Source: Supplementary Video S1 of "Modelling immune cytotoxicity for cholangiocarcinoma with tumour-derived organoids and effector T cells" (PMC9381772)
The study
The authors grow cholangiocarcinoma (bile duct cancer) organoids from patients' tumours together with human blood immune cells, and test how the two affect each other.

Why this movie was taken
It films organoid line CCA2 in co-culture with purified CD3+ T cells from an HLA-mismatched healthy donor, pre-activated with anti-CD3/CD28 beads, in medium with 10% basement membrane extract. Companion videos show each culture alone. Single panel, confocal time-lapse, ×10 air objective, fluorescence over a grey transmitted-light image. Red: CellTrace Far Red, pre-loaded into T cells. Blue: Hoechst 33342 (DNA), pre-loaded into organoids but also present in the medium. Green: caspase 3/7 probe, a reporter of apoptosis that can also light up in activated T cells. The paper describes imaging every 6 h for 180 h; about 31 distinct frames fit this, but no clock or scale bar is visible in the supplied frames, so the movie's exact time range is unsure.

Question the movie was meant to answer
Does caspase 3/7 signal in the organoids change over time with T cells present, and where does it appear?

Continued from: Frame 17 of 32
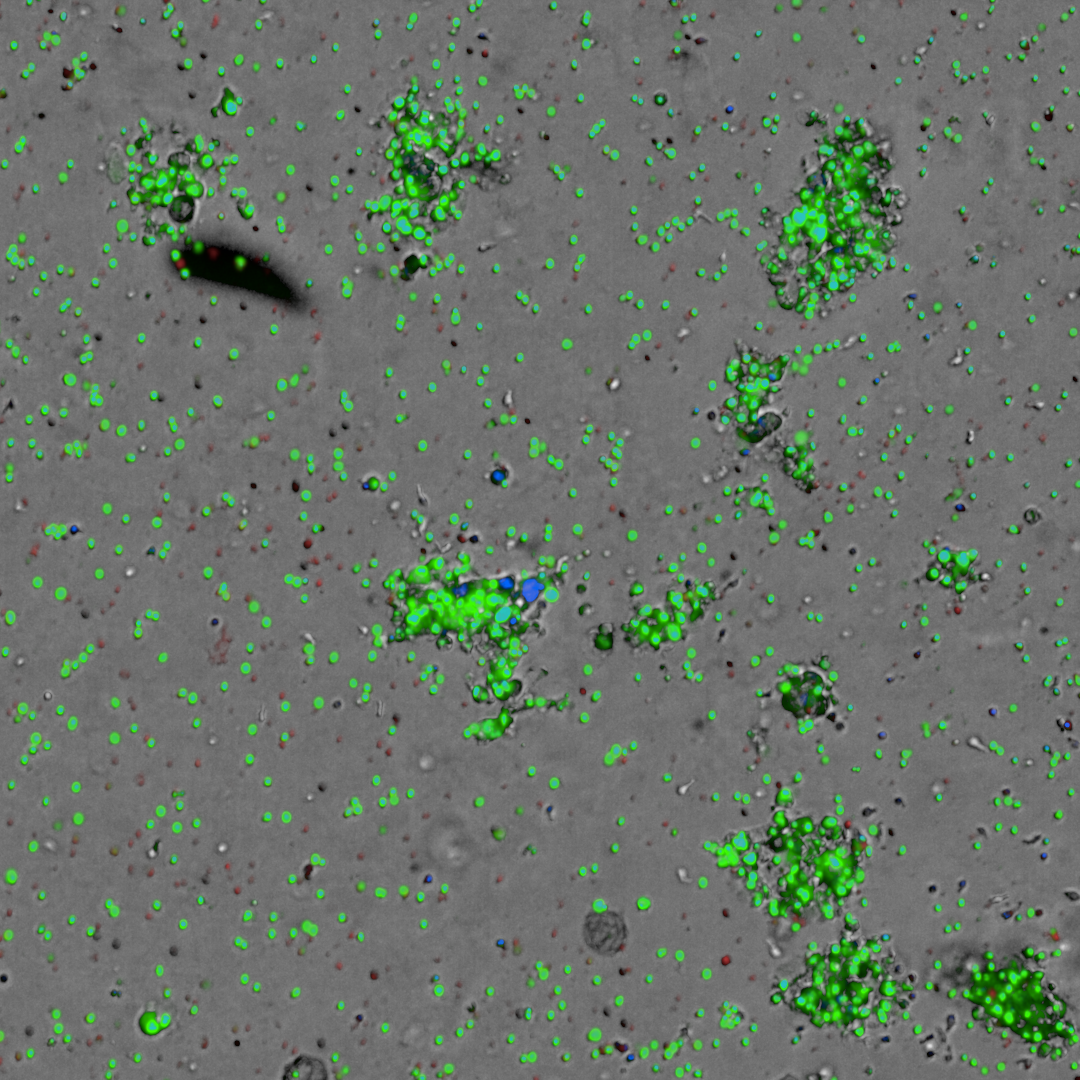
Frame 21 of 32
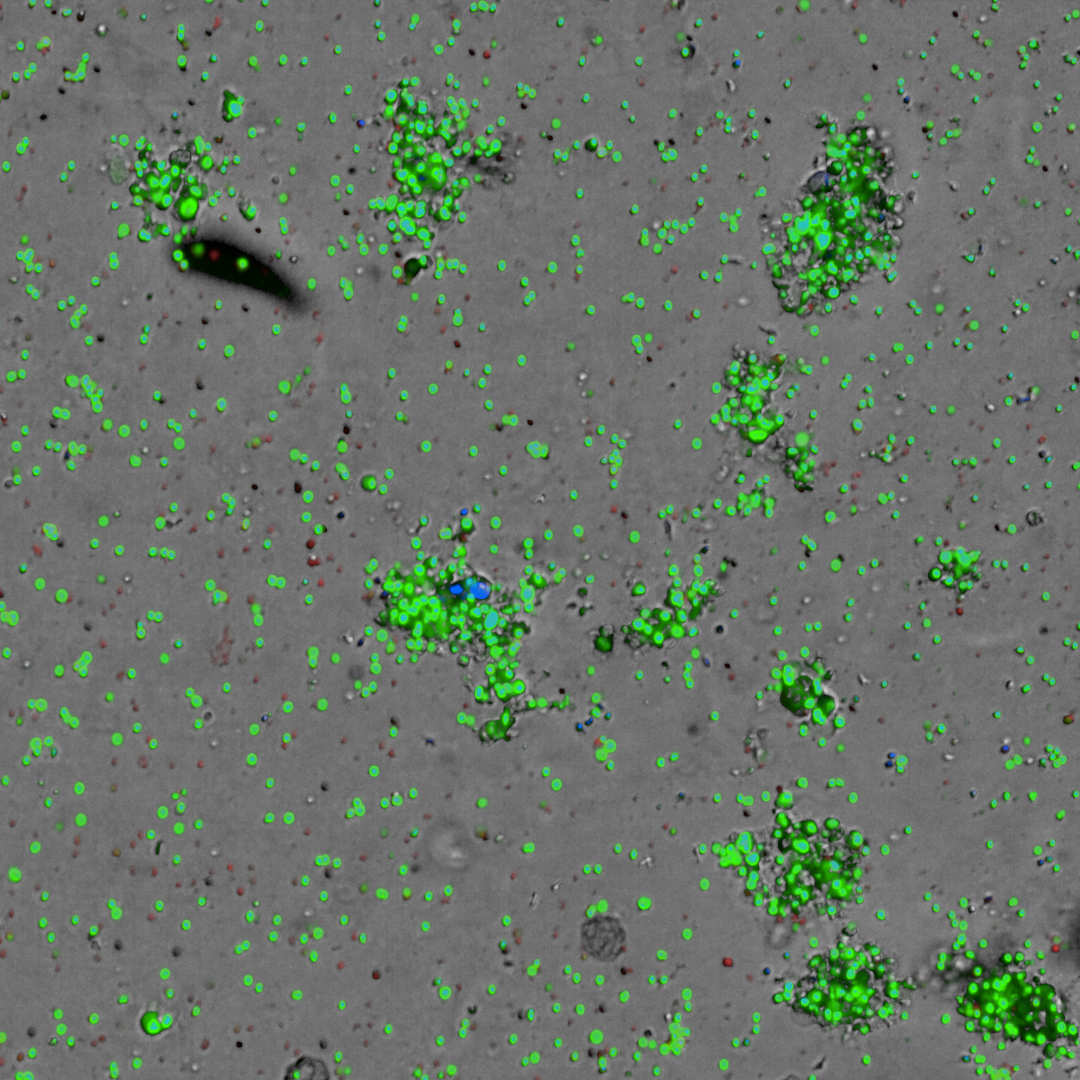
The last sheltered epithelial pockets are now switching on caspase, one at a time. The smooth unit on the central-right remnant has two lobes. The upper lobe lights up between frames 18 and 19, with one bright spot where its own Hoechst-marked nucleus lay; the lower lobe stays caspase-poor through frame 20 and lights up at frame 21. At the upper left, the rounded unit also stays caspase-poor through frame 20, then is replaced by a bright, swollen body at frame 21. Rounding therefore only delayed its death, or was an early step in it. Such late, abrupt switches fit caspase activation with a threshold. In melanoma cells, sublethal T-cell hits add up to death only if they follow within about an hour of each other (PMC8410835), so a local burst of contacts is a more likely trigger than slow accumulation over days.

The small right organoid stays compact but now has strong signal in its lobes, so its injury has probably become apoptosis. The central-left mass loses its taut upper border and contracts, carrying its still caspase-poor Hoechst-bright body inward.

A smooth, caspase-poor unit with weak Hoechst becomes visible at the largest organoid's edge, so killing is still incomplete.

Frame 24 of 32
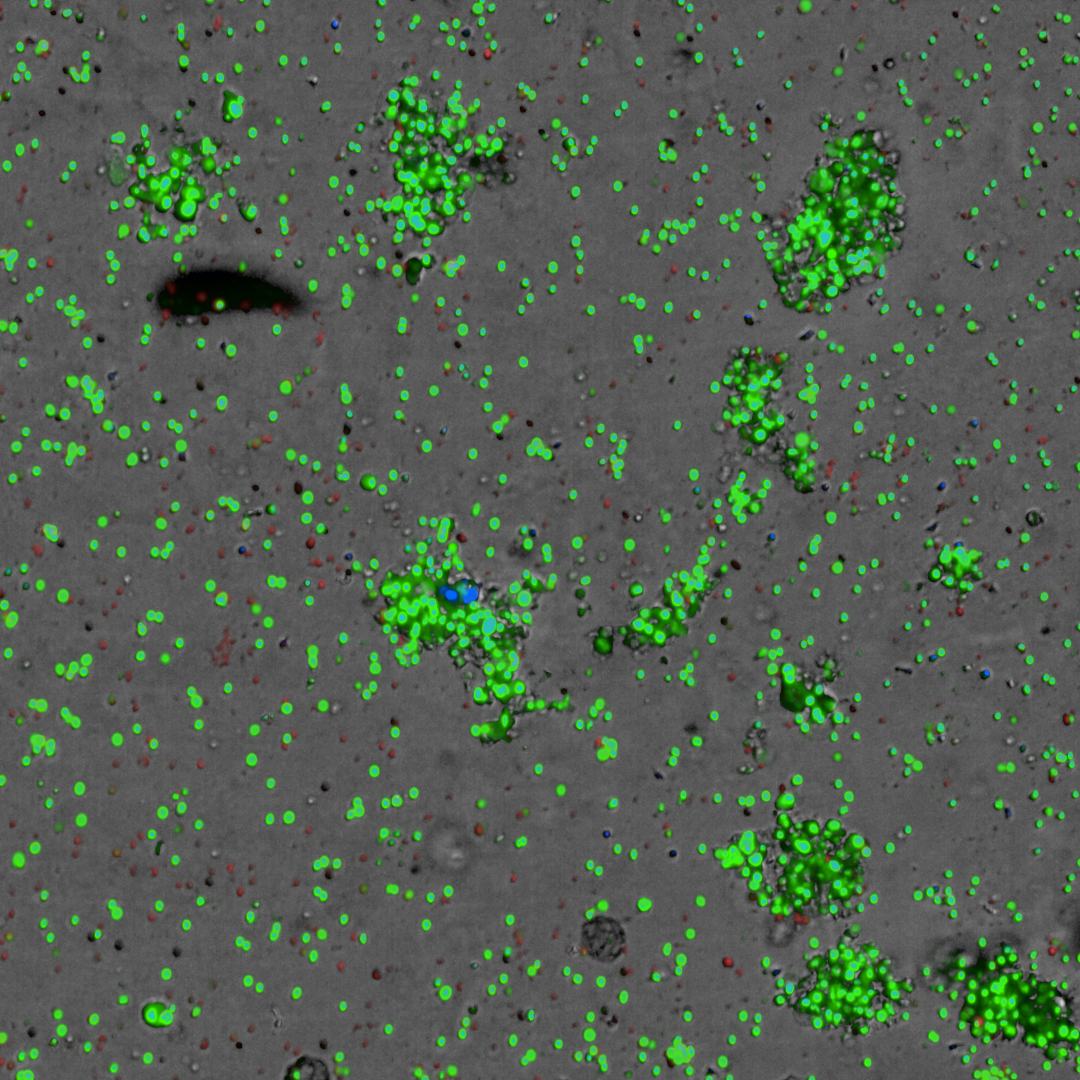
The co-culture is now near the end of its killing phase: few protected epithelial units remain, and those still change one at a time. The smooth, caspase-poor unit at the edge of the largest organoid lights up throughout within one interval, by frame 22, and keeps its rounded outline. Signal filling a unit larger than a T cell is probably epithelial, so it has crossed the same late threshold as the earlier pockets. The small right organoid loses its smooth, lobed border and shrinks to an angular, caspase-positive remnant. Its earlier re-compaction therefore did not save it, and cell shrinkage and loss of junctions probably underlie this collapse.

The large masses barely change shape. About nine in ten caspase-positive free cells stay in place, again favouring dead cells over active T cells. The brightening across the field at frame 24 is a display change, shared by the companion films at the same time point, and not new apoptosis.

The Hoechst-bright body in the central-left mass is still mostly caspase-poor, so some cells there may still resist or escape effective hits. The flat lower-centre body is unchanged.

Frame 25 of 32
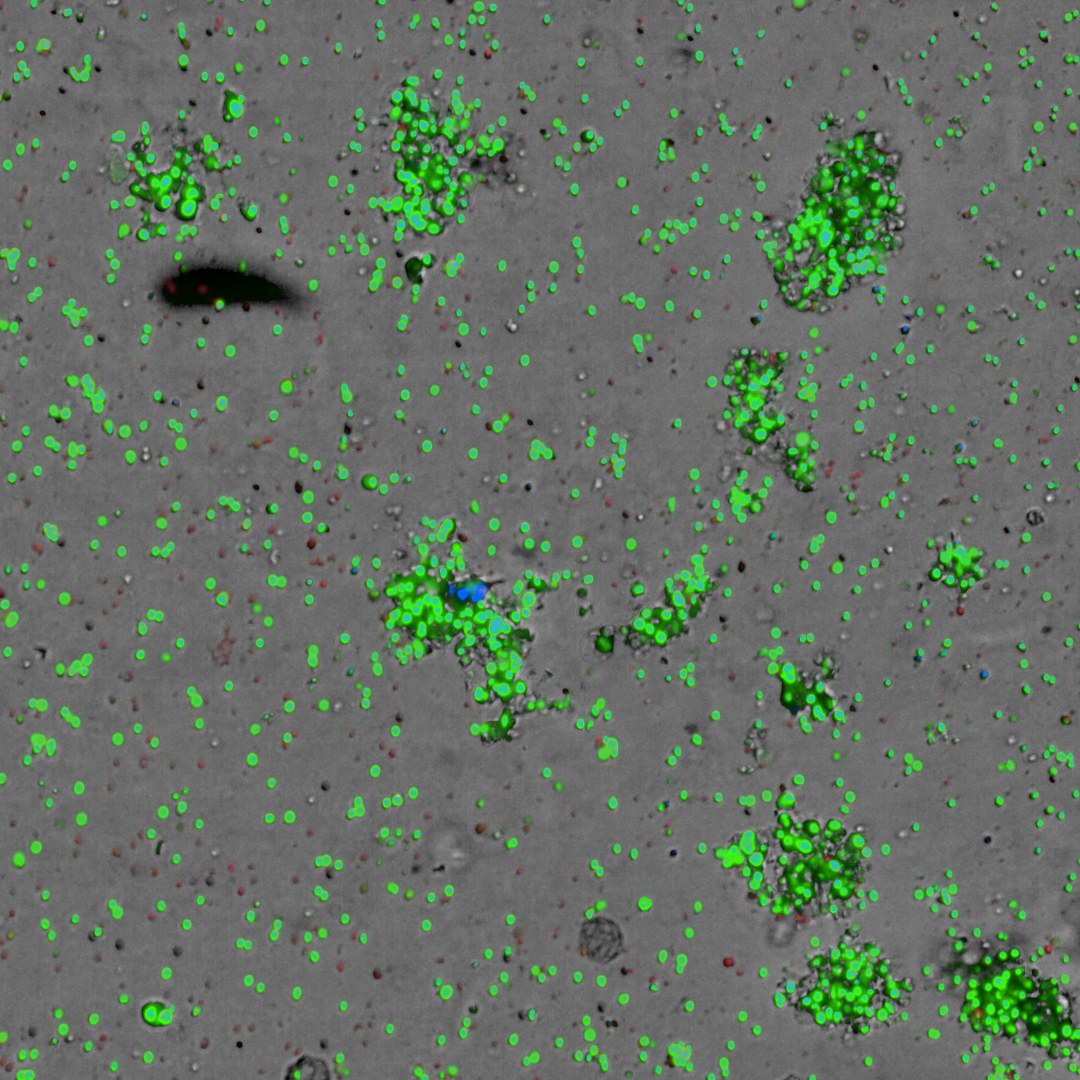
Killing has nearly plateaued. The large masses keep their shape and caspase pattern, and no further epithelial unit clearly switches on caspase, as expected when few intact targets remain.

The Hoechst-bright body in the central-left mass still changes. Its two bright nuclei draw closer together as the mass contracts, with a dim area of mixed Hoechst and caspase signal between them, so it is caspase-poor rather than untouched. A thin, dark process now projects from its side. Small Hoechst-bearing, T-cell-sized bodies lay at that spot one interval earlier, so the process is more likely an elongated T cell against the body than an epithelial protrusion.

Living attackers may be running short too. More than nine in ten caspase-positive free cells stay in place, and almost all caspase-negative ones now do so as well: only about 2 in 100 appear in new positions, against roughly a quarter at frame 13. A loss of motile T cells could therefore contribute to the slowdown, along with the shortage of targets. The flat lower-centre body stays unchanged and says little about resistance.

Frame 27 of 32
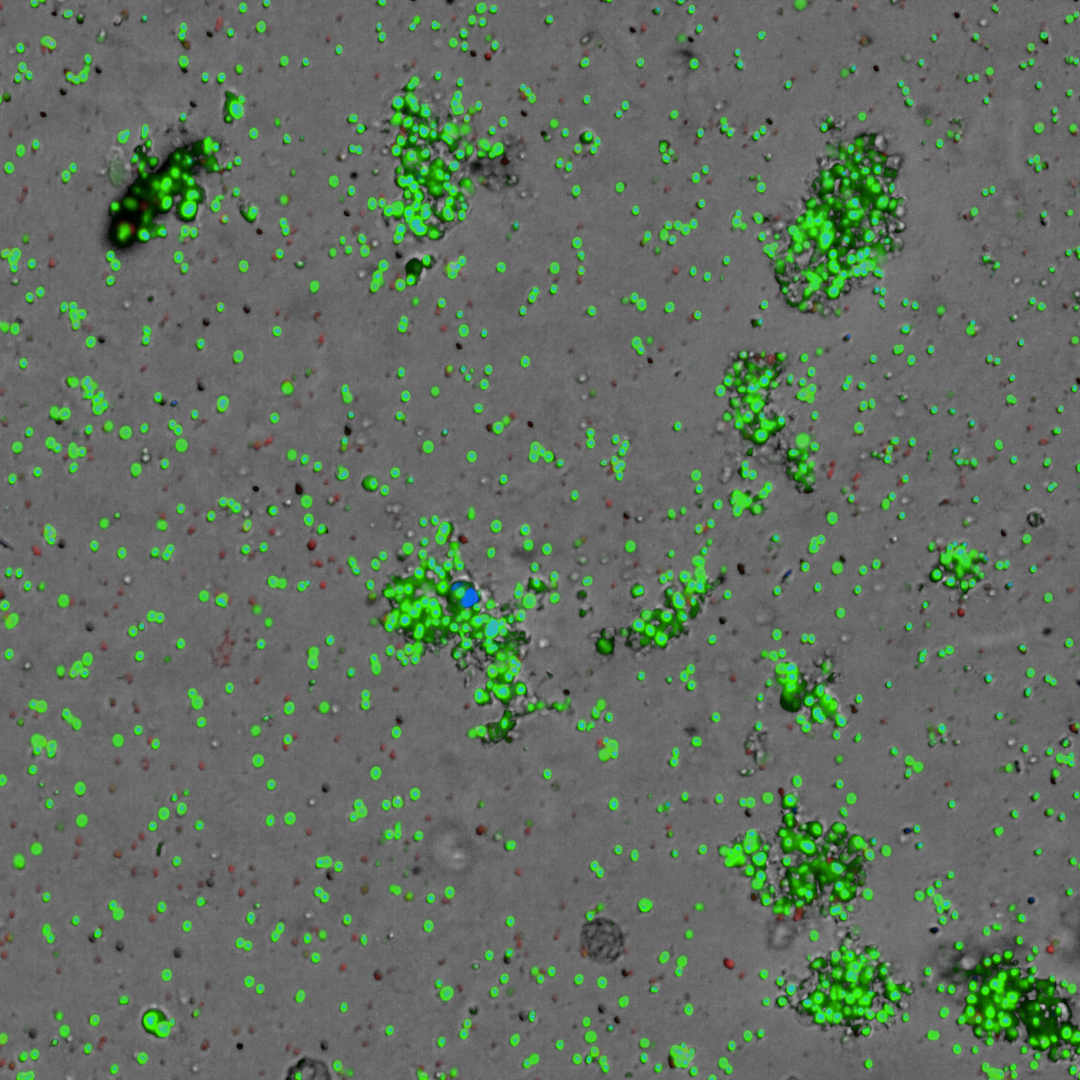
The Hoechst-bright body in the central-left mass, one of the last caspase-poor units, may now be crossing into apoptosis. Its bright nuclei draw into one compact patch at frame 26, as diffuse caspase signal and a round bright spot appear beside it. By frame 27 the body is rounded, with the spot in its centre and Hoechst at its margins. Rounding and nuclear crowding with diffuse caspase signal fit a dying cell group. However, the central spot is T-cell-sized and gains a Hoechst core like the caspase-positive cells around it, so it could be a dead T cell lying on or inside the body. The elongated cell at its side is no longer there, so at least one T cell probably still moved.

A smaller remnant on the right also rounds into a smooth, dimly caspase-positive lobe, showing some late remodelling. The large masses otherwise hold their pattern; the darkening at the upper left is an opaque object drifting over that organoid, not death. Hardly any free cells change position.

The flat lower-centre body remains dim and unchanged, which does not show that it is healthy.

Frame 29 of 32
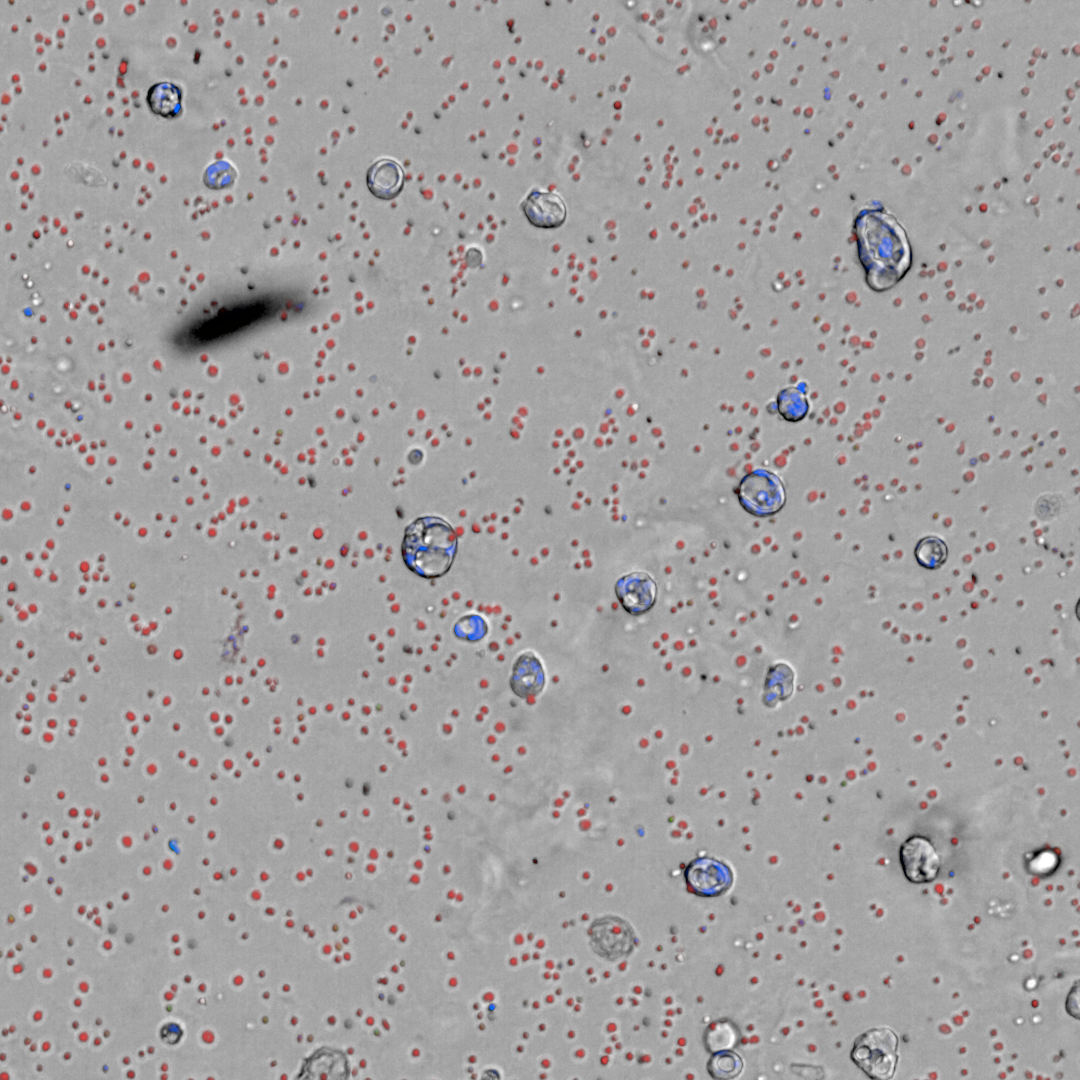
The culture has not recovered: this frame is almost certainly the true start of the experiment, placed after its end. Both companion films open in this same state, and dispersed, apoptotic epithelium could not rebuild smooth, separate organoids, nor could CellTrace return to nearly every T cell.

Read as the baseline, the small organoids have taut borders, some have lumens, and caspase signal is nearly absent from both epithelium and free cells. Most free cells carry CellTrace without Hoechst, so the later caspase- and Hoechst-positive ones are probably mostly T cells that changed in culture; T cells filmed alone change in the same way. Organoids filmed alone also enlarge several-fold while staying cohesive, so the far larger late masses here probably combine epithelial growth and fusion with T-cell accumulation. Hoechst lies mainly in organoids, so at this time it does mark the tumour cells.

The lower-centre body is already flat, granular and without clear Hoechst, in nearly the same place as at frame 27. It was therefore probably non-viable or inert from the beginning.

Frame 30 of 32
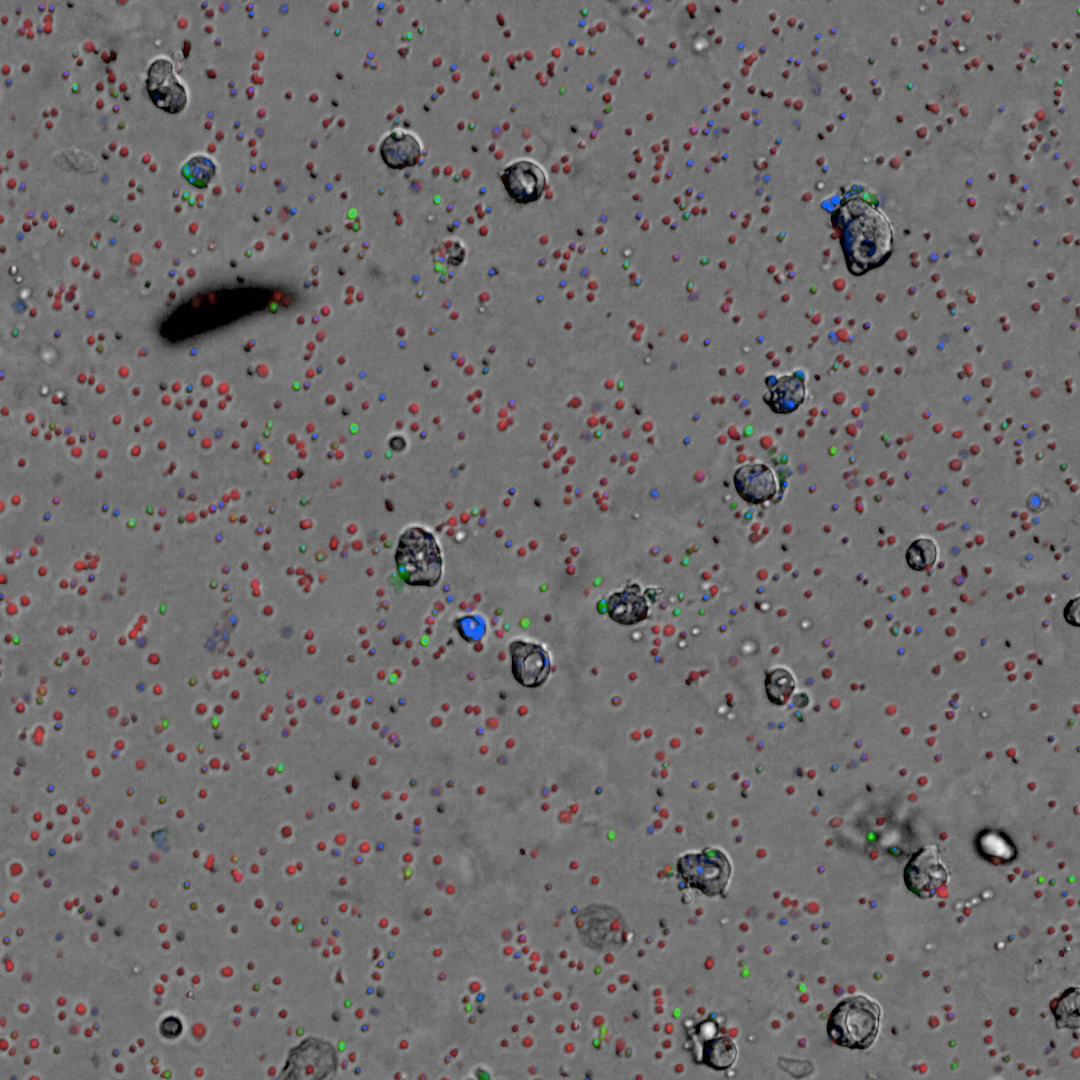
The T cells change first: within one interval, many free cells become Hoechst-positive and a minority caspase-positive, before most organoids show internal caspase signal. Many of the Hoechst-positive cells look smaller than their CellTrace-bright neighbours, which suggests early death after bead stimulation and handling, although dye uptake or activation remains possible. T cells filmed alone begin the same change over the same first hours, so contact with tumour cells is not needed. Many others keep strong CellTrace, so they have neither lost the dye nor diluted it much so far.

Caspase signal at the organoids is confined to edges: one pole of the largest organoid, the lower edges of the central-left and upper-left ones, and one side of the central one. These spots are probably newly attached T cells or the first dying epithelial cells. The central-left epithelium also loses its large open lumens, perhaps through fluid loss or contraction, but stays cohesive. The darker display may exaggerate brightness changes, but not this edge localisation.

This is about 6 h into the culture. Frame 1 shows the same trend further on, with fewer CellTrace-bright and more caspase-positive free cells, so it is a later time point and not the baseline.

